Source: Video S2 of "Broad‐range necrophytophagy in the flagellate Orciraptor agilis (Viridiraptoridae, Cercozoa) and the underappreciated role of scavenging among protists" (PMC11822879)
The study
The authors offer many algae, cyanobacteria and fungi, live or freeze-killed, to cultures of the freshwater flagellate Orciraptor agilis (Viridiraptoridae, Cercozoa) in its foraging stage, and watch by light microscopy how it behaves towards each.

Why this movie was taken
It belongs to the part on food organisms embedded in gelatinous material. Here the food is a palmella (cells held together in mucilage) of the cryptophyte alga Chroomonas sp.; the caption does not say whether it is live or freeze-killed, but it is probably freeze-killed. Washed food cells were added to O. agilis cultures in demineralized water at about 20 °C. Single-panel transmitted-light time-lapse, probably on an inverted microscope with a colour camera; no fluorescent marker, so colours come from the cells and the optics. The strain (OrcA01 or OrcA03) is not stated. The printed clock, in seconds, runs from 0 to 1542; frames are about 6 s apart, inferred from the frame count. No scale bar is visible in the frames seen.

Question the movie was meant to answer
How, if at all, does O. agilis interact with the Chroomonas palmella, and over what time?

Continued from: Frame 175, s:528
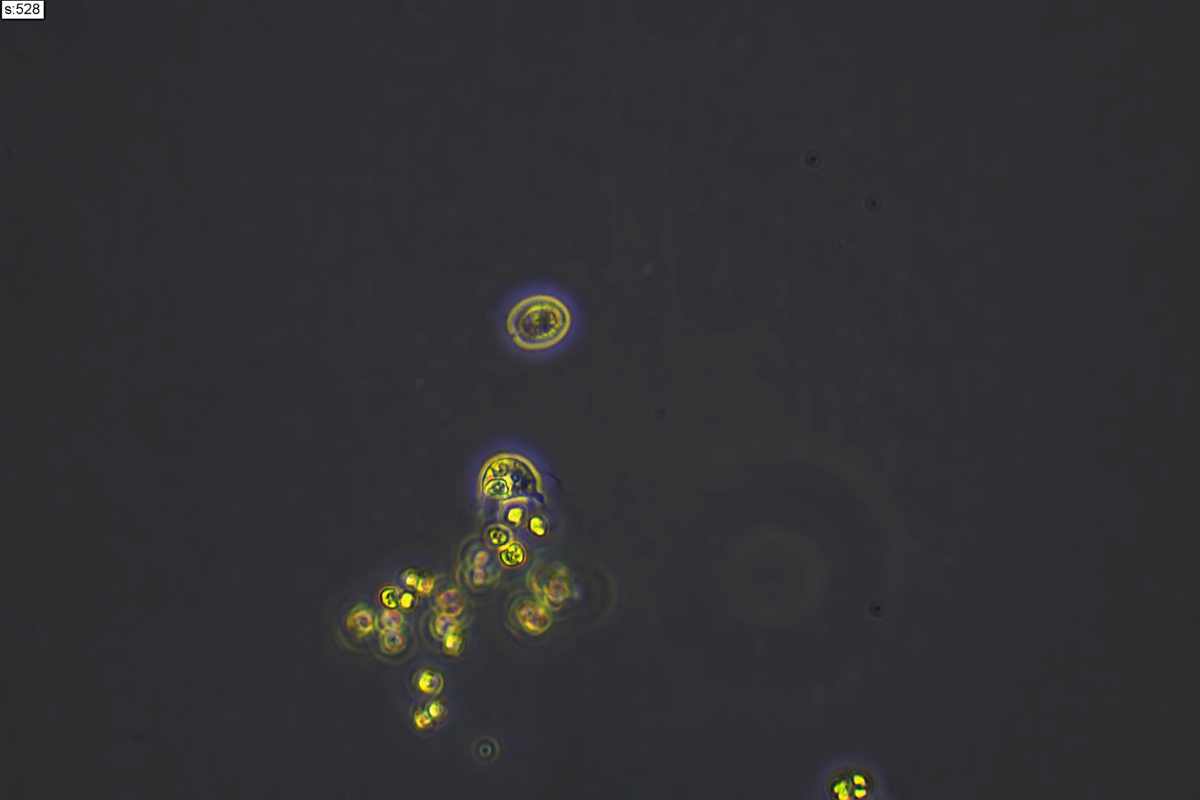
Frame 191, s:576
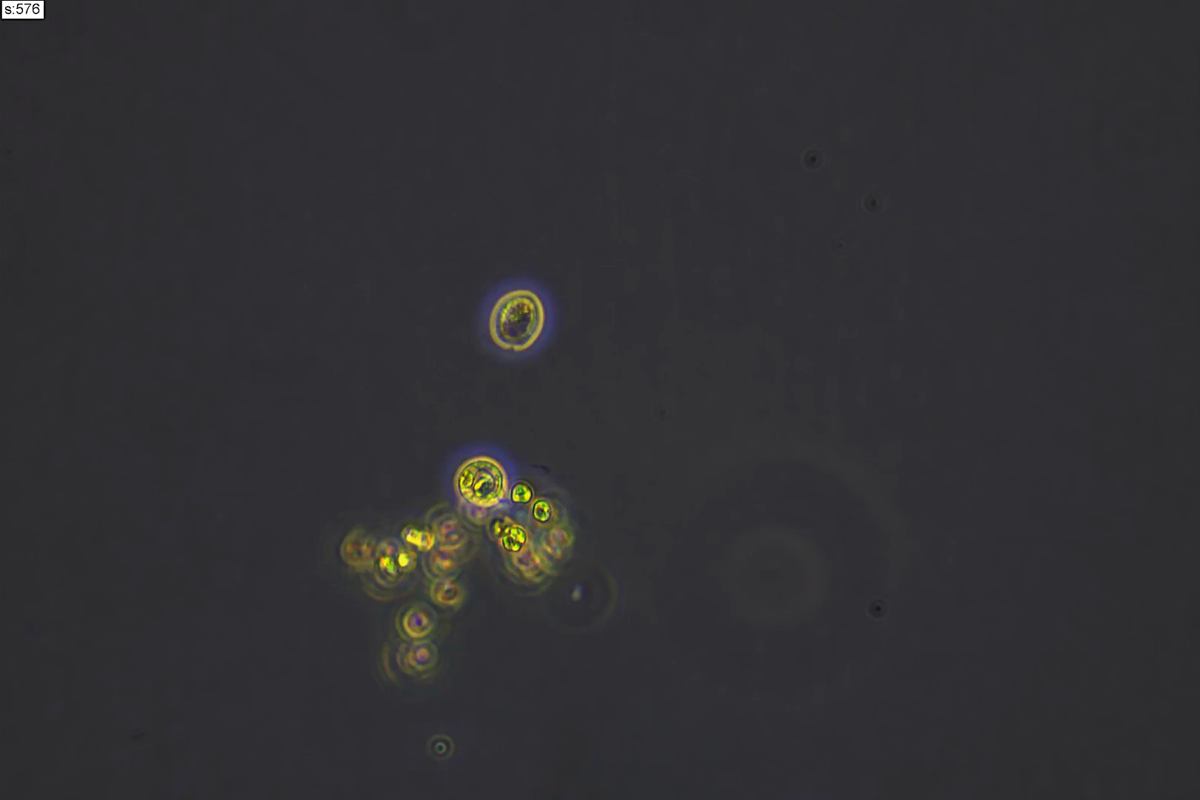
The flagellate withdraws its broad feeding front and rounds up against the palmella, again without visibly taking in an alga. Between 528 and 543 s the dome's base narrows to a pale neck that bypasses the two facing algae and reaches toward the pair behind them. By 552 s the cell is nearly spherical and stays so, as expected if cortical actin retracts the lamella while a short attachment remains. It may be probing the gel or hauling on it. The round and crescent-shaped bodies inside are probably earlier food vacuoles.

The palmella now changes its apparent layout: the facing algae come to lie beside the flagellate, while the outlying cells draw closer together and partly leave focus. This is mostly explained by the colony tilting, though a pull through soft mucilage could contribute; no alga comes free. A thin dark thread keeps close to the flagellate's side and could be a flagellum, but its attachment is not resolved. The second round cell keeps tumbling without contact.

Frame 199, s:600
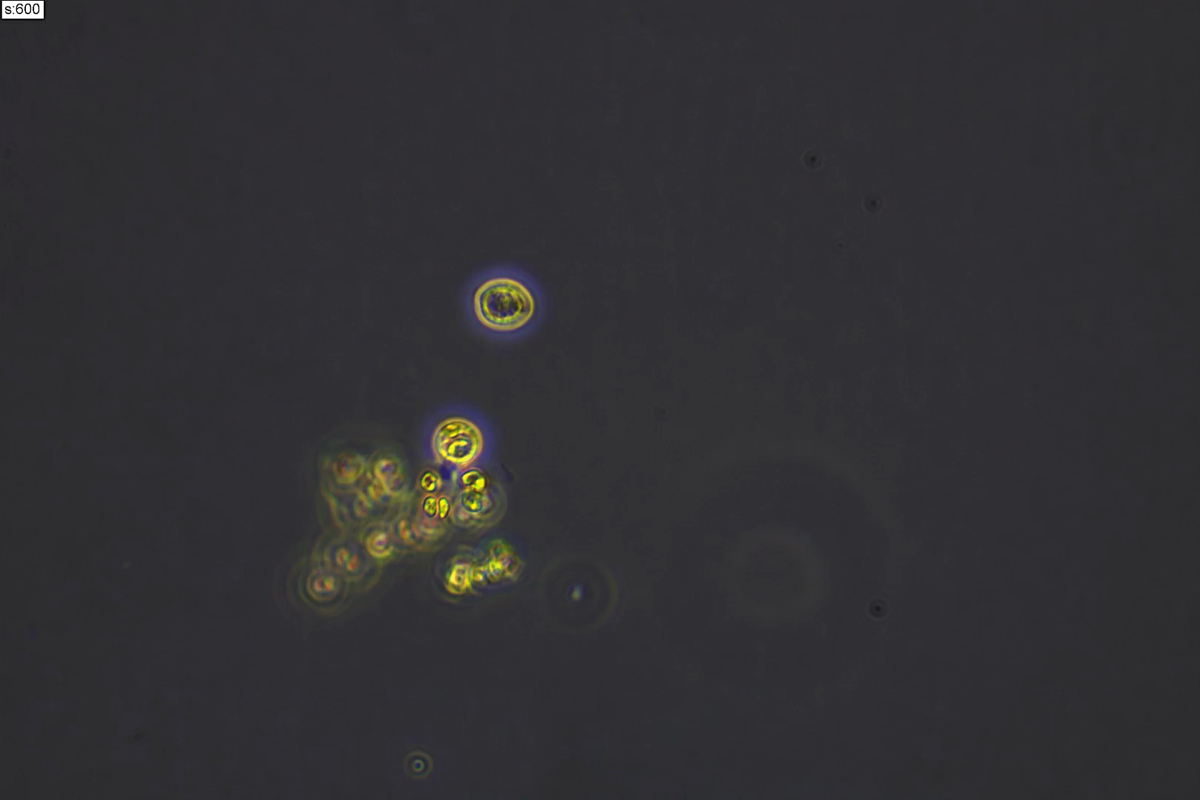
The flagellate holds on to the palmella by a narrow base while the two turn almost as one body, and it takes in no further alga. It stays spherical, and the turn brings two groups of algae to either side of its base, with a narrow, dark-looking gap or stalk running between them. This is probably the short attachment left after the lamella retracted, now seen from the side, though mucilage could fill the same space.

The nearest algae keep nearly their earlier distances from the flagellate, so this is not visible hauling, and the possible pull through soft gel at 576 s loses support. The outlying algae swing around and change focus, as expected of a colony both turning and tilting. The oval and crescent-shaped bodies inside the flagellate turn in the same direction, which suggests firm attachment and persistent food vacuoles. The dark thread also swings round with the pair without visibly beating, so it belongs to one of them, but whether it is a flagellum remains open.

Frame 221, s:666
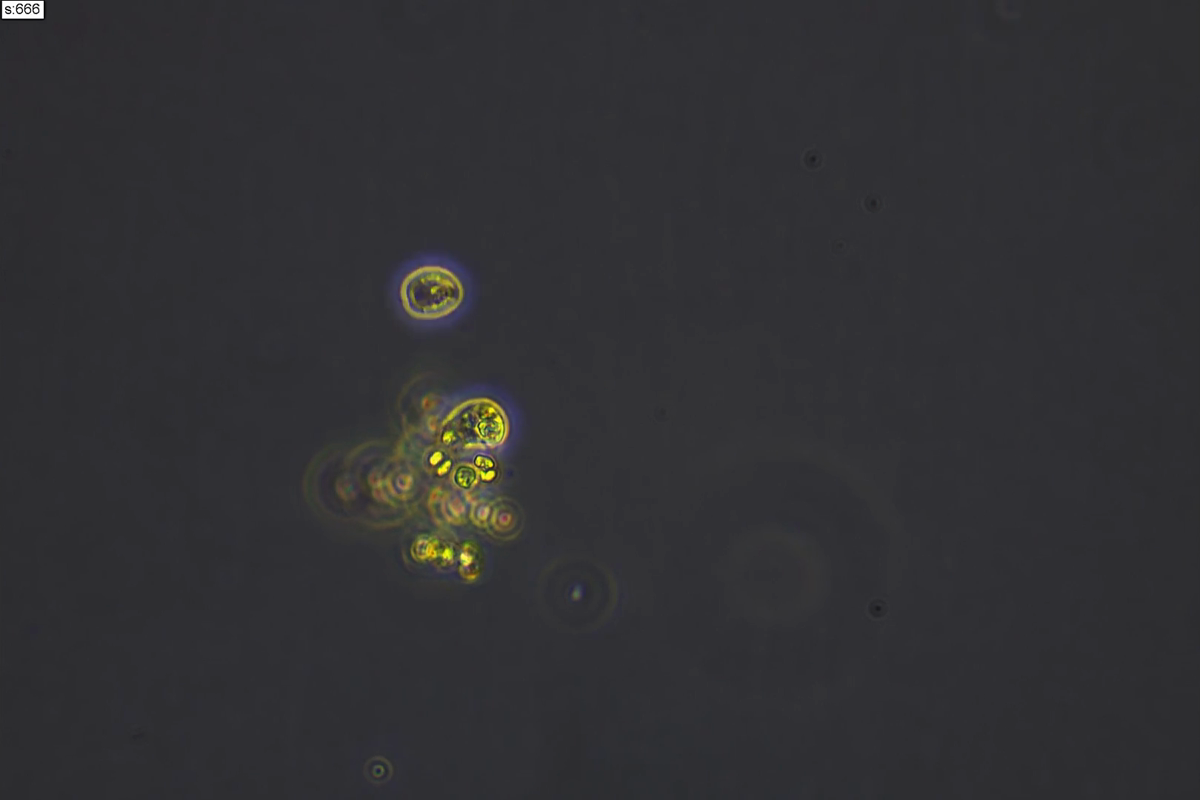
The flagellate makes a second feeding attempt, this time by spreading over an alga rather than pulling it out. It stays spherical on its narrow base until about 621 s. By 633 s the base has widened into a broad lobe reaching the single alga beside it, and by 645 s body and lobe have merged into a bean shape. This alga then lies inside the tapered end, while the pair next to it stays outside at nearly the same distance, so the front has moved over the prey. Actin-driven extension of a phagocytic cup fits this, and the attachment left after the lamella retracted apparently served as its starting point. No closure is resolved, so the alga may be only covered, or may lie above or below the lobe.

A round, rimmed body, probably an earlier food vacuole, stays at the opposite end; the darker space between may be another vacuole. The algae on the other side of the base remain outside, and none comes loose, so any breach of the mucilage is local. The second round cell still tumbles past without contact.

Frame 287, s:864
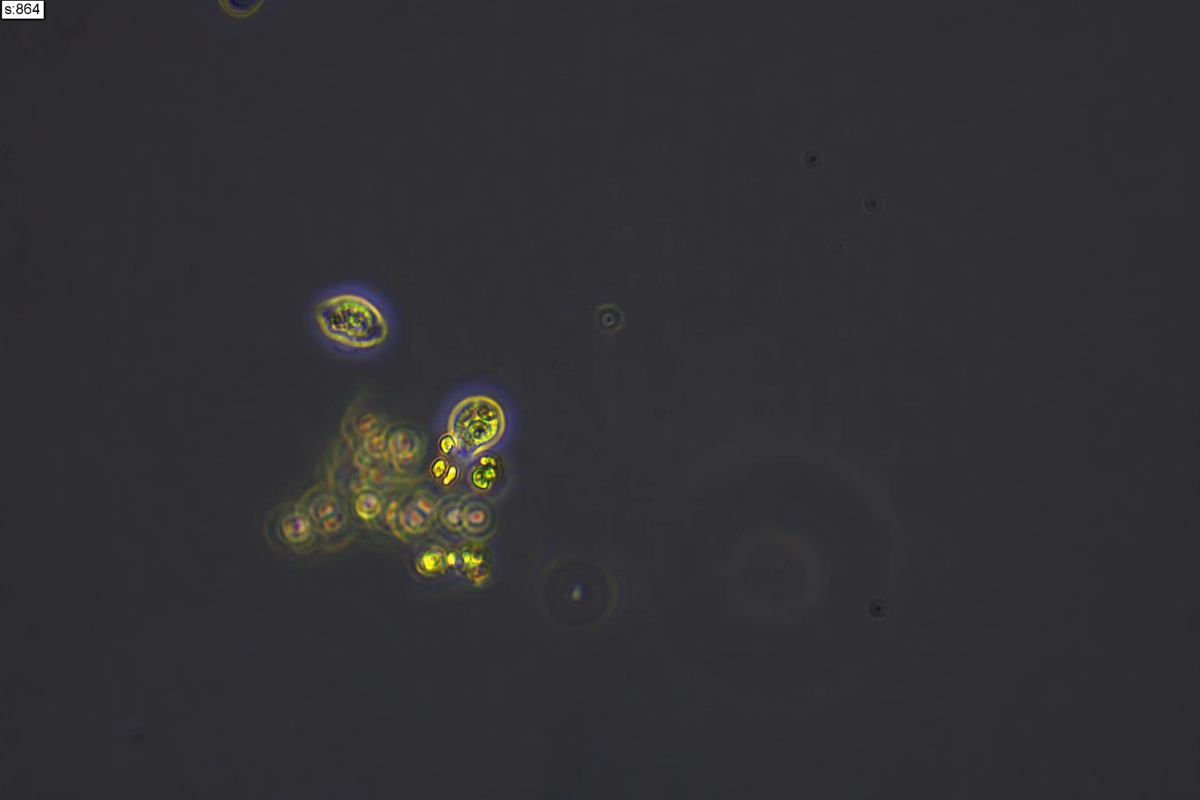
The flagellate lets go of the alga it had covered, so its second feeding attempt fails, or at least stops. The broad lobe still covers this alga at about 699 s, then gradually draws back. By about 732 s the alga lies at the flagellate's margin, by about 798 s beside it, and by 864 s it is clearly outside, still close to its neighbouring pair. The cup therefore never sealed, or the lobe only overlay the alga. Retraction of cortical actin fits a change over one to two minutes, perhaps because the mucilage held the prey.

The flagellate is round again, with a narrow tip between the algae, so it keeps its hold. Rimmed bodies persist inside, probably earlier food vacuoles, although their positions change. The outlying algae spread apart and come nearer focus, mostly after about 831 s, which fits the colony tilting rather than its gel dissolving; no alga comes free.

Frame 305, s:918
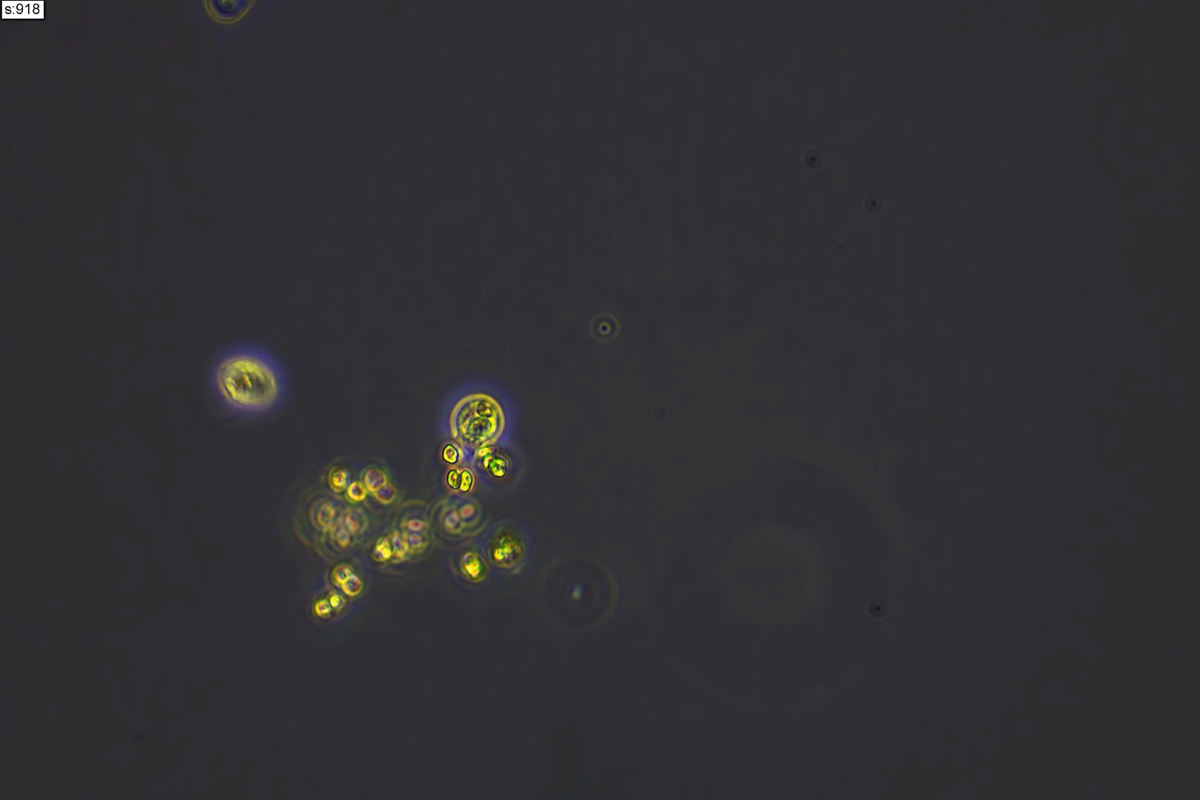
The flagellate keeps its narrow hold on the palmella but makes no new feeding attempt. Its body rounds up slightly and stays in place, with its tip between the algae and rimmed bodies, probably food vacuoles, still inside. The alga released by 864 s stays beside its pair, now a little farther from the flagellate's margin, so this release holds. On the other side of the tip, the algal clump comes closer to the base, but nothing encloses it.

The outlying algae swing and come into focus mainly between about 873 and 891 s, then nearly stop, while the flagellate hardly moves. The colony has probably tilted about the attachment, as a flexible gel would allow, and no alga comes free.

The second large cell shows itself to be a live flagellate. A thin thread curves out from its side from about 870 s and changes shape between frames. From about 882 s the cell turns rapidly and moves about two of its own diameters away by 918 s, and at 894 s two threads, one straight and one looped, leave it from the same place. Threads spring from a notch in its outline at 888 and 900 s, as flagella would. With its size and its pigmented contents, it is probably a fed O. agilis that swims off without attacking.

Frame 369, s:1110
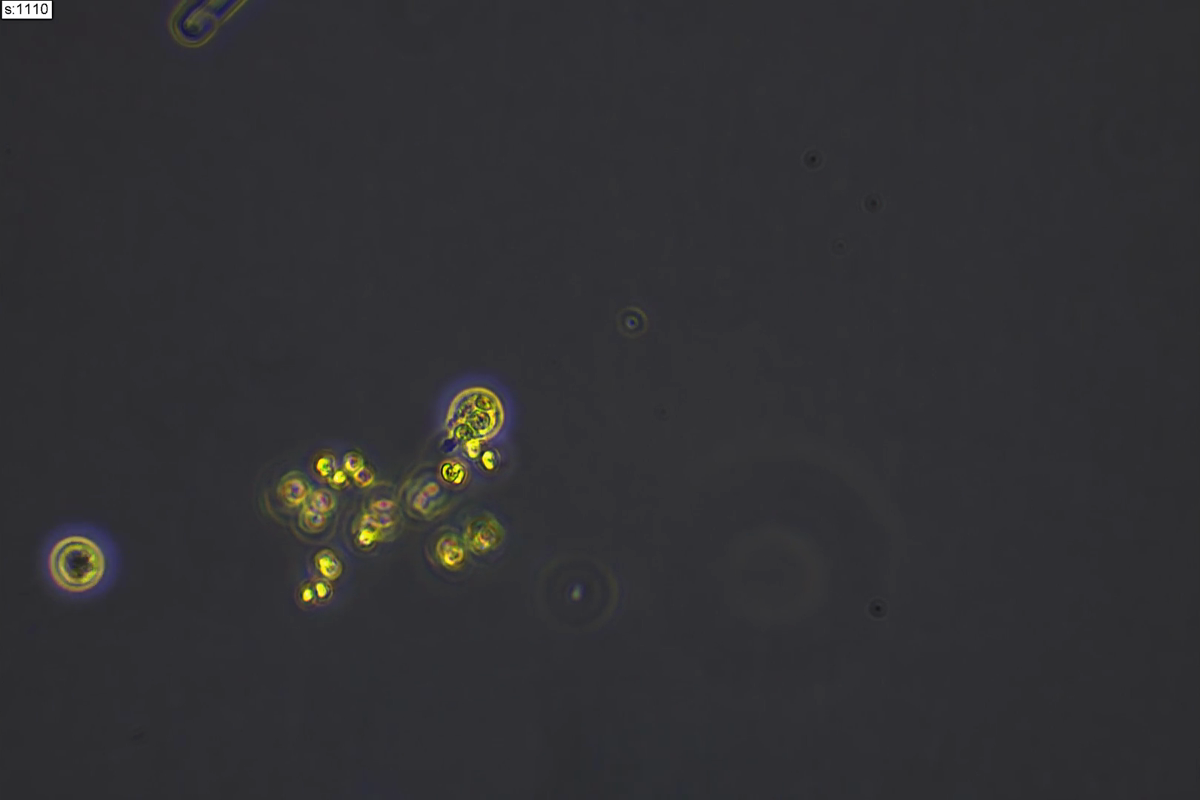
The flagellate draws in the alga it had released, after a long pause. Until about 1077 s it stays round on its narrow hold, with this alga outside beside the pair. The alga then moves steadily across the flagellate's margin and by 1110 s lies just inside the base as a rimmed body, where the smooth outline has become open and ragged. The pair stays behind, and its distance from the alga grows from about one and a half to more than two algal diameters, so the prey is pulled out of its place rather than overgrown, unlike the attempt at 666 s. From about 1092 s a thin, dark, irregular process lies outside the rim where the alga had been, probably a pseudopodium that helped to move it. Actin-driven retraction of a phagocytic cup fits a change within about 33 s. The seal is not resolved, but this continuous path makes simple overlap unlikely.

The other algae keep roughly their arrangement, so any break in the gel is local. The second large cell moves past the colony, slowing after about 1014 s, without contact.

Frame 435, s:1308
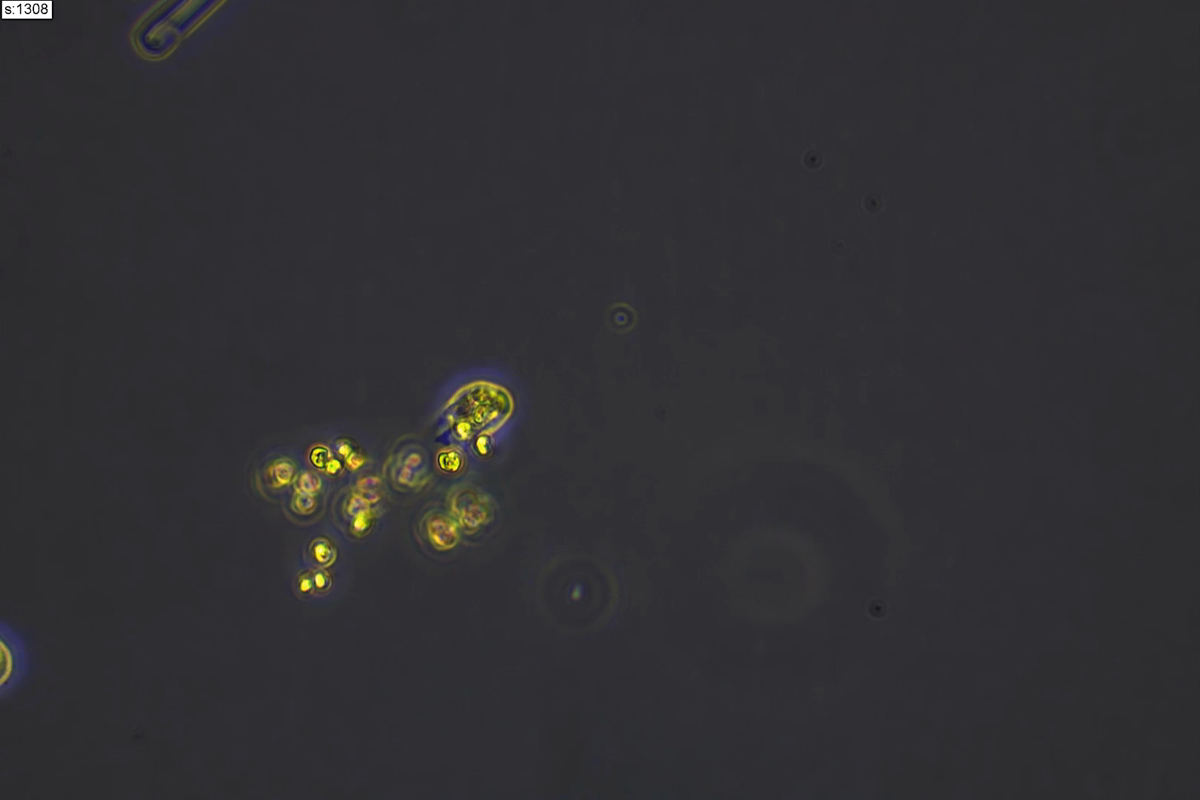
The flagellate carries the alga it drew in deeper, then spreads its front around another. The swallowed alga can be followed from the base at 1110 s along the inside of the cell to the side away from the open rim by about 1190 s, where it bulges the outline until about 1280 s and then becomes hard to separate from the other contents. Its movement inside the flagellate's outline, and its absence from its old place, strongly support uptake into a food vacuole.

Meanwhile the base stays open. A dark, irregular process remains beside it, and from about 1155 to 1240 s short finger-like processes project from the rim, probably pseudopodia probing the gel. From about 1150 s the cell gradually becomes a lopsided dome and, mostly after 1275 s, stretches into a deep U whose rims flank the nearer remaining alga. This alga stays about as far from the flagellate's opposite end, while a second lies at the rim and a third remains outside. Cortical actin is probably advancing the lip of a phagocytic cup, but no seal is visible, and the similar front at 666 s was later withdrawn.

The colony tilts slightly and its gel still holds. The second large cell drifts back and forth at the field's edge.

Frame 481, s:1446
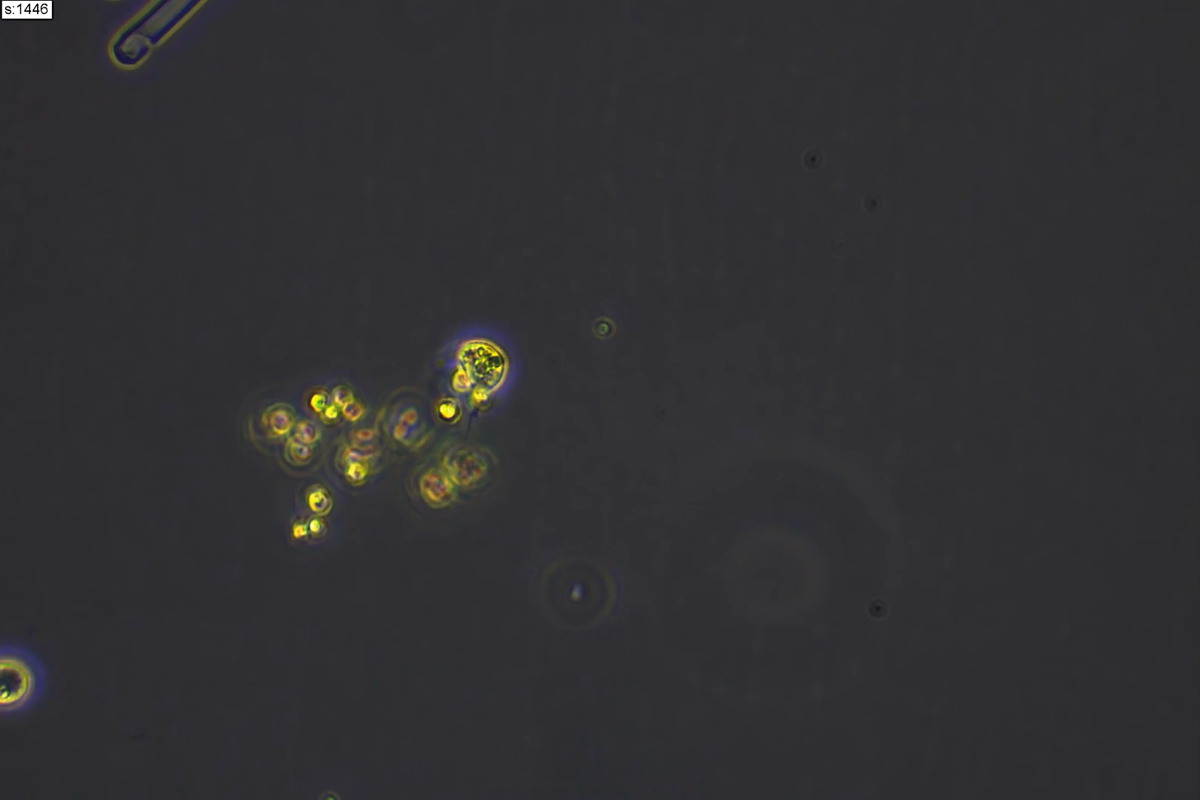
The flagellate makes no visible progress with this alga and its front is probably drawing back. The deep U is still there at 1344 s. The nearly round body seen from 1347 s must be read with care: the observer refocused at that moment, so the sudden change of outline partly reflects another optical plane. In this plane a pale, blurred lobe beside the nearer alga, probably the remaining flank of the U, fades over the next minute and a half, which fits slow withdrawal of cortical actin. The alga it had flanked sits at the flagellate's margin and the second at its base. Both keep almost the same distance from the third alga outside, so neither has been pulled out, although part of a cup could still cover the nearer one. The mucilage may be preventing the lip from closing.

A thin, dark, forked thread projects past the base and changes its branching and direction over tens of seconds. It may have been present but out of focus before. It could be fine cell extensions, the flagella or a strand of mucilage. The granular contents rearrange slowly, and colony and predator stay together without any alga coming loose.

